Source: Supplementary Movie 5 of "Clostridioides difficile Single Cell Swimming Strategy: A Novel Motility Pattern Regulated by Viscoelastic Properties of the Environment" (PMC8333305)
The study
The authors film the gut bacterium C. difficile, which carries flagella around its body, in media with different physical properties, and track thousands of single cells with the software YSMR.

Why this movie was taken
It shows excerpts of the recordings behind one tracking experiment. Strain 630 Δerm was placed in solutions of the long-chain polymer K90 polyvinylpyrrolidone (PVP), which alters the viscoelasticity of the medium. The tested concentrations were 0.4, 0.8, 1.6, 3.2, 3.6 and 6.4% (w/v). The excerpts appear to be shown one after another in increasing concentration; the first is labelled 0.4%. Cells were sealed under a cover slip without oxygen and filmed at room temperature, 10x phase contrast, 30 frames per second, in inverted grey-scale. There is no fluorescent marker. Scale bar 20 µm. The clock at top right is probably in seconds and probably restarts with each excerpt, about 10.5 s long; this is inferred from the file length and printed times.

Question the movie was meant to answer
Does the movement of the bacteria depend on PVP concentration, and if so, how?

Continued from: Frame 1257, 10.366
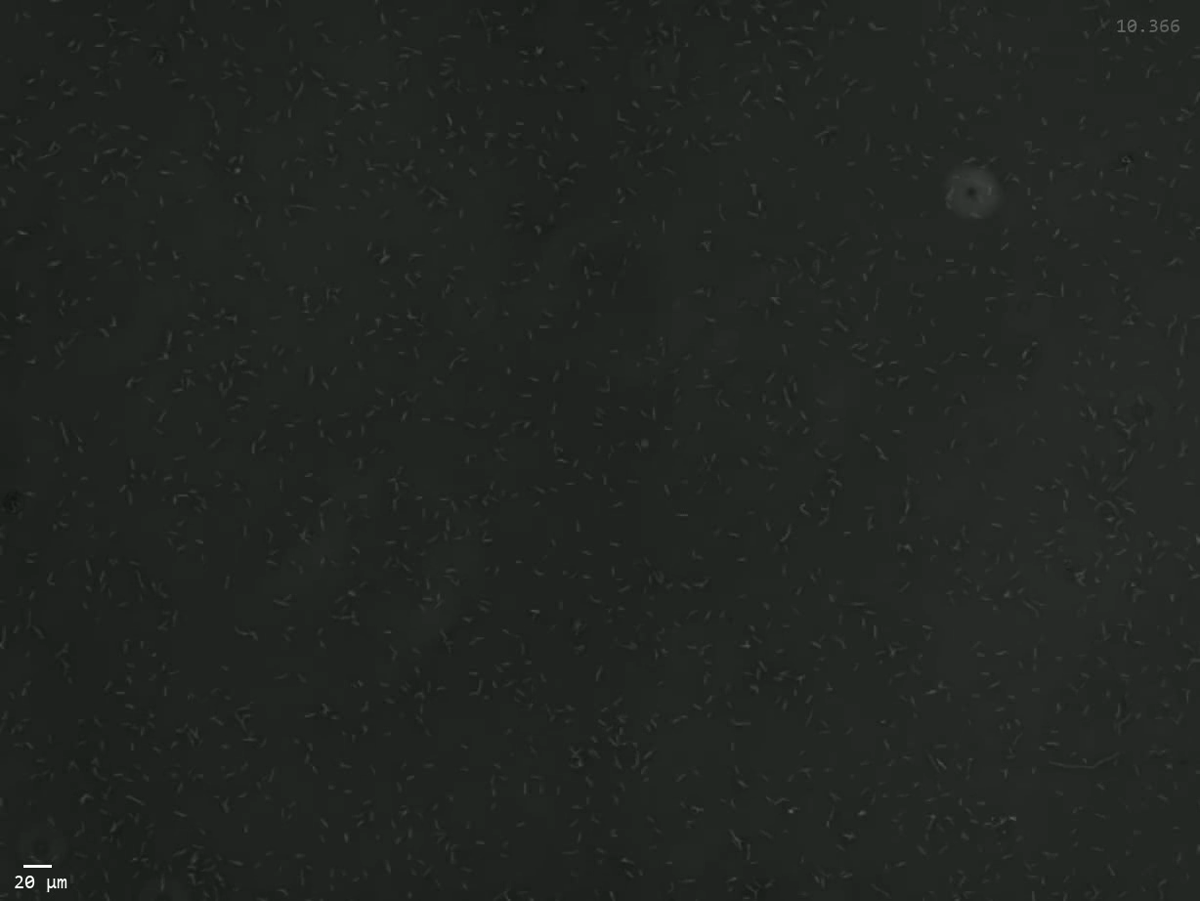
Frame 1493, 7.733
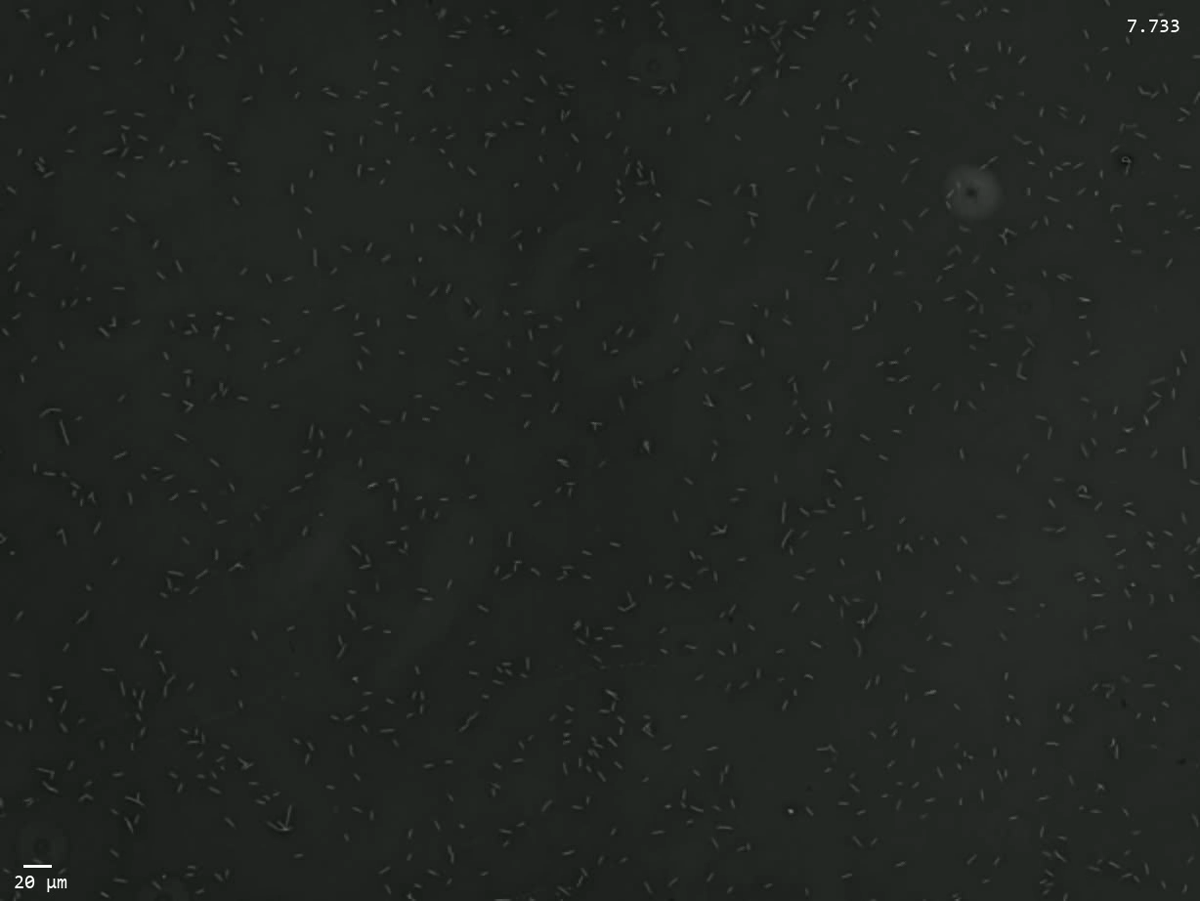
At 3.6% PVP, nearly half of the bacteria swim, at about 11 µm/s and mostly in long straight runs, so this small added dose has not stalled propulsion. In the close-up, most swimmers have been replaced between views about 1.3 s apart. A long upright rod near the edge, tentatively matched, advances roughly 15 µm along its axis in the last 1.3 s, about 12 µm/s. Some swimmers trace closed loops 15-35 µm across, again suggesting cells that circle beside the glass. Directed flagellar thrust is the cause, since heat would move such a cell far less than a micrometre.

An almost equal share, also nearly half, keeps the same place and angle throughout, with few cells in between. The still cells tend to be the shorter ones. They may be attached to the glass or have idle motors; in fluid this thick, even a free, inactive cell would barely drift or turn. Because the swimmers are as fast as at 3.2%, drag has not visibly begun to win. The split looks like a difference between cells or between samples rather than a gradual slowing of everyone.

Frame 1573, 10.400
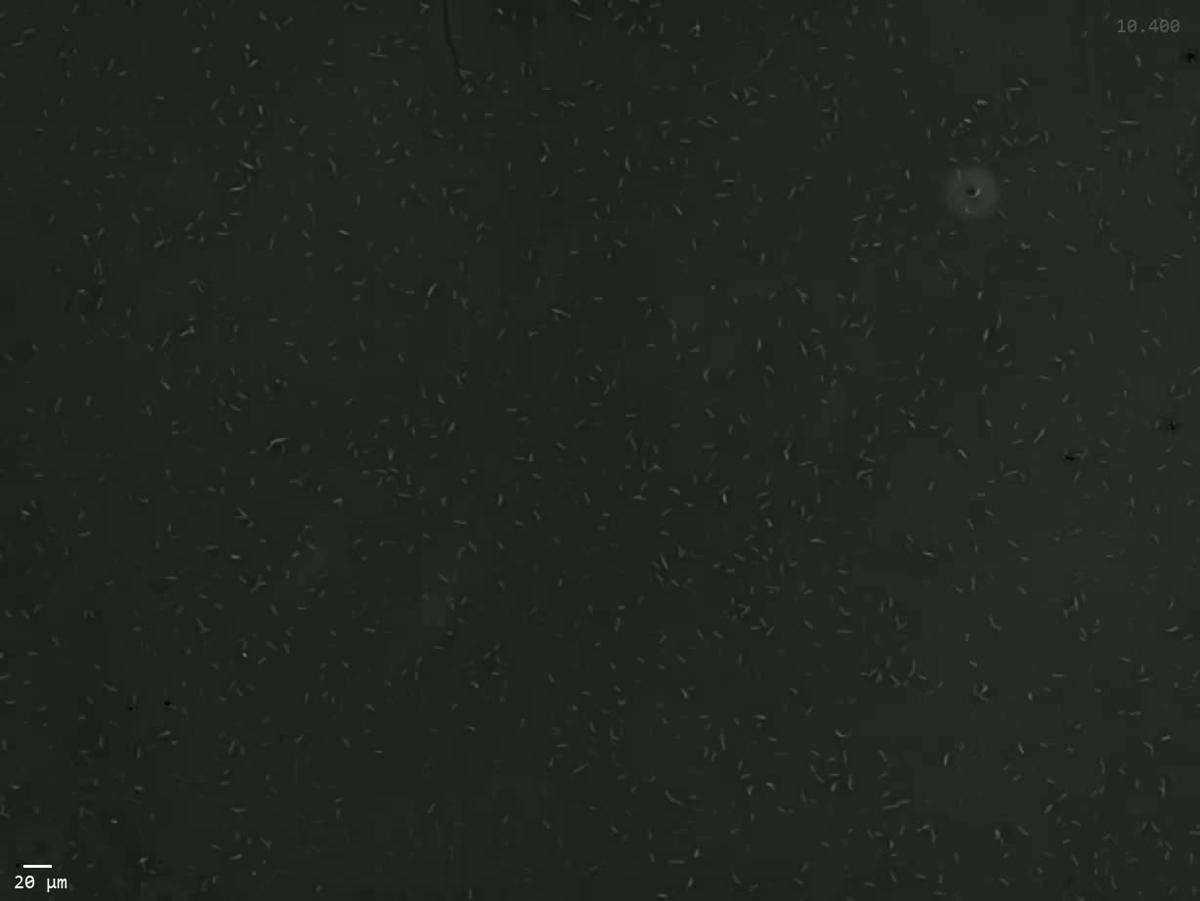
At 3.6% PVP, many bacteria keep swimming until the fade begins, so their flagella still deliver thrust after 10 s, while others hardly move. The long upright rod near the edge, which I can match with fair confidence, glides about 20-25 µm along its own axis over 2.3 s. That is roughly 10 µm/s, close to the 3.2% range, so drag has not visibly overtaken thrust in this cell.

A kinked rod stays near one site over the same period, probably held at the glass or idle. Elsewhere, several rods converge into a crossed knot that loosens and rearranges within about a second, more like crossing swimmers than lasting adhesion.

Near 10.4 s, mostly the next sample is visible, presumably 6.4%, so the change in crowd says nothing about survival or motility. The large ringed speck persists at full contrast across the change, so it probably lies on the optics; its fixity cannot exclude flow, whereas the cells' independent headings still do.

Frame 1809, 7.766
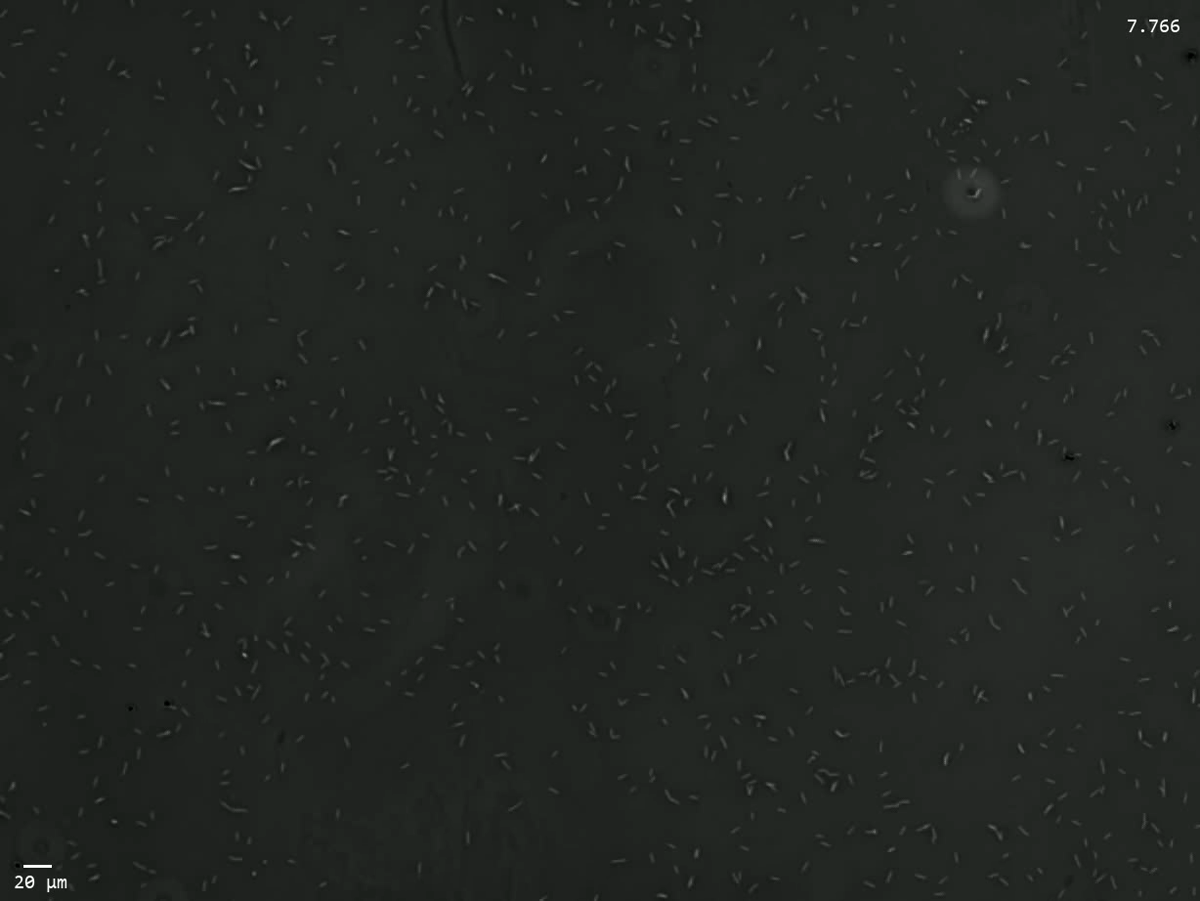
At 6.4% PVP, confirmed by the label, the population divides sharply: about three-quarters of the bacteria do not move, while roughly one in seven swims in long, very straight runs. In the close-up nearly a hundred rods present early in the excerpt keep the same place and angle to within a fraction of a micrometre. Past them others glide along their own axes at about 6-7 µm/s, covering 40-60 µm in 8 s with almost no turning or backing up.

In fluid probably tens of times more viscous than water, heat would shift a free, inactive rod well under a micrometre and turn it only a few degrees. Stillness therefore cannot separate attached cells from idle ones. The runs are far too long for diffusion, and their different headings among motionless neighbours exclude flow, so these cells' flagella deliver steady thrust.

The swimmers are clearly slower than the 11 µm/s seen at 3.6%, which suggests that added drag now costs speed. It does not scramble direction: thick fluid keeps the paths straighter than before. Few cells move at in-between speeds, so the still majority is unlikely to be just the slow tail of one population; samples may differ in their active fraction.

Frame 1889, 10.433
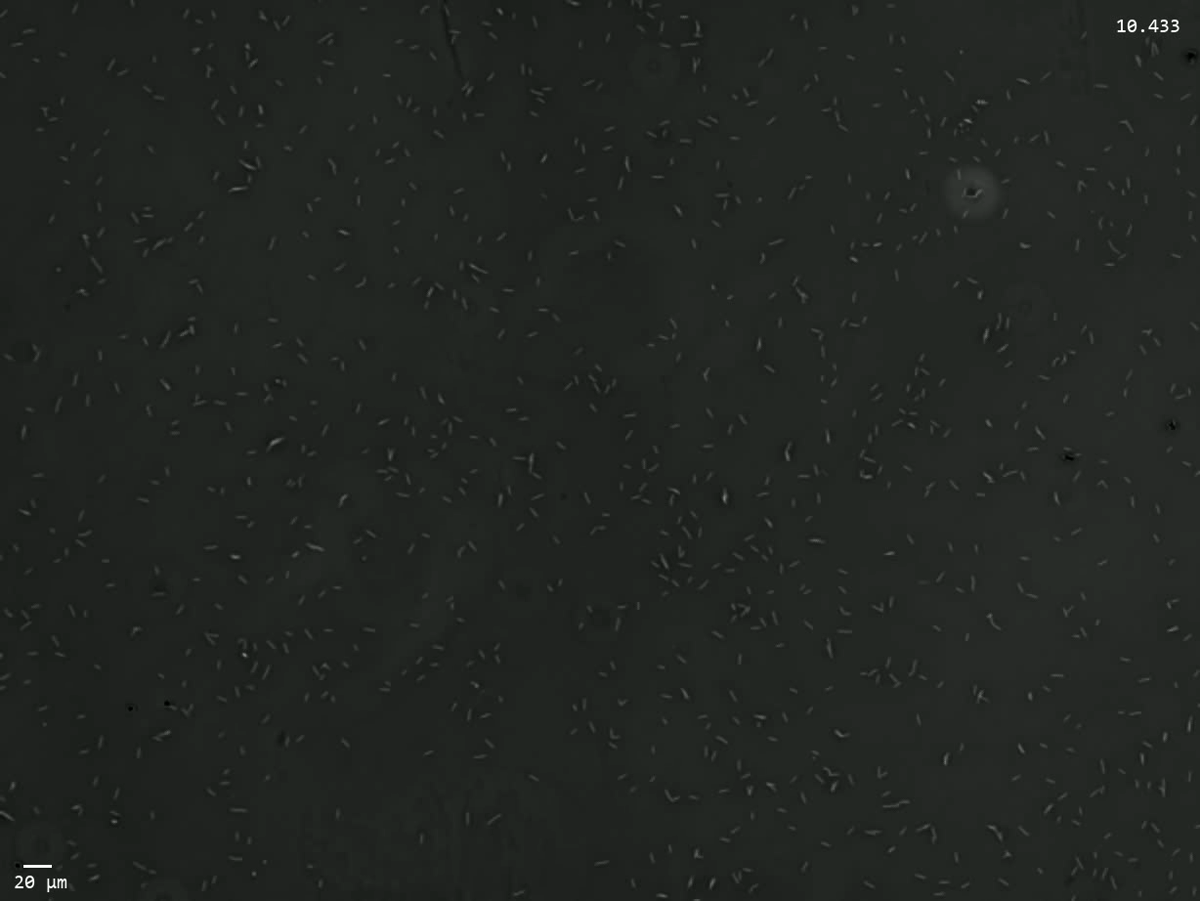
At 6.4% PVP, a minority of bacteria still drive themselves forward while most stay put, and the split persists unchanged to the end of the recording. Nearly three-quarters of the cells keep the same place and angle for another 2.7 s. They may be attached, idle or too heavily loaded, and stillness in fluid this thick cannot tell these apart. Among them, about one cell in seven advances roughly 15-20 µm along its own axis, on different headings. That is far beyond diffusion, and the motionless neighbours exclude bulk flow, so their flagella still deliver thrust. Their 6-7 µm/s is below the 10-12 µm/s of 3.2 and 3.6%, consistent with drag lowering speed.

Across these excerpts, cells shuttle back and forth at 0.4, 0.8 and 1.6%, with strokes growing from about 2 to 4 to 6 µm, and then run without reversing at 3.2% and above. Polymer therefore seems chiefly to lengthen the time a cell keeps one direction, and only at the highest dose does speed fall. The share of still cells follows no simple order, being about 40% at 1.6%, 5% at 3.2%, 45% at 3.6% and 73% at 6.4%, and may reflect separate samples.

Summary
*C. difficile* swims by rotating flagella spread around its body. In other peritrichous bacteria these gather into a pushing bundle; if filaments all pushed against each other, headway would be negligible (PMC6048115).

At 0.4% PVP (clock 0–10.3 s), most cells shuttled along their own axes, about 2 µm forward and back, reversing about every 0.3 s. At 0.8% (0–10.3 s), nearly all did so, with strokes of about 4 µm and a reversal every 0.5 s. At 1.6% (to 10.2 s), about 40% stayed still; most others made strokes of about 6 µm lasting about 1 s, and a few ran. At 3.2%, nearly nine in ten ran without reversing at about 10–11 µm/s from the first second until the fade at 10.4 s. At 3.6% (to 10.4 s), nearly half ran at about 11 µm/s and nearly half were still. At 6.4% (to 10.4 s), about one in seven ran, very straight, at 6–7 µm/s, while three-quarters were still.

More polymer probably holds filaments in one pushing arrangement for longer, until drag costs speed. Flagella were not resolved, so this mechanism is a guess.

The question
Movement depends on PVP concentration. Within a stroke, cells already reach about 6–8 µm/s at low dose, so their motors work; what changes is persistence. Strokes lengthen from 0.4 to 1.6%, and reversals all but vanish at 3.2% and above. Swimmers are fastest at 3.2–3.6% and slower at 6.4%. The clearest evidence is the contrast between back-and-forth motion at 0.4–0.8% (0–10.3 s) and runs at 3.2% (0–10.4 s).

The share of moving cells is a less safe guide. In another movie of the same strain and dose series from this study, stroke lengths rise in the same order and swimmers again slow at 6.4% (about 9 against 11–12 µm/s), but about 37% are still at 3.2% and almost none at 3.6 or 6.4%. The still fraction here may therefore belong to the sample rather than the dose. A later paper by the same group also states that long runs occurred only when large molecules such as PVP or mucin raised matrix elasticity (PMC10098170). This movie answers partly: each dose is one short excerpt, and a viscosity-matched control would be needed to separate elasticity from viscosity.

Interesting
1. The shuttling has a dose-dependent rhythm: the interval between reversals roughly doubles with each doubling of polymer (about 0.3, 0.5 and 1.1 s), while stroke speed hardly changes. I am confident of the pattern at 0.8 and 1.6%, less of the exact time at 0.4%. Motor switching, as in an *E. coli* strain that swims forward and backward (PMC7522084), or filaments bundling at either end in turn could cause it. Fluorescent filaments, or a mutant whose motors cannot switch, would tell.

2. Still and running cells coexist with few in between at 3.6 and 6.4%. On/off switching of flagella is known in *C. difficile* R20291, but strain 630 was reported not to do it (PMC8890394), so attachment or idle motors seem likelier here. At 3.6% the shorter rods are more often still. Flagellin staining, optical-trap release and non-stick glass would separate these.

3. At 3.2%, a filament or chain about 35 µm long swam at about 14 µm/s, faster than most short rods, and speed rose slightly with length. Thrust may grow with length because longer bodies carry more flagella. The movement is clear, its cause is not. Plotting speed against length with flagella stained and septa labelled would test it.

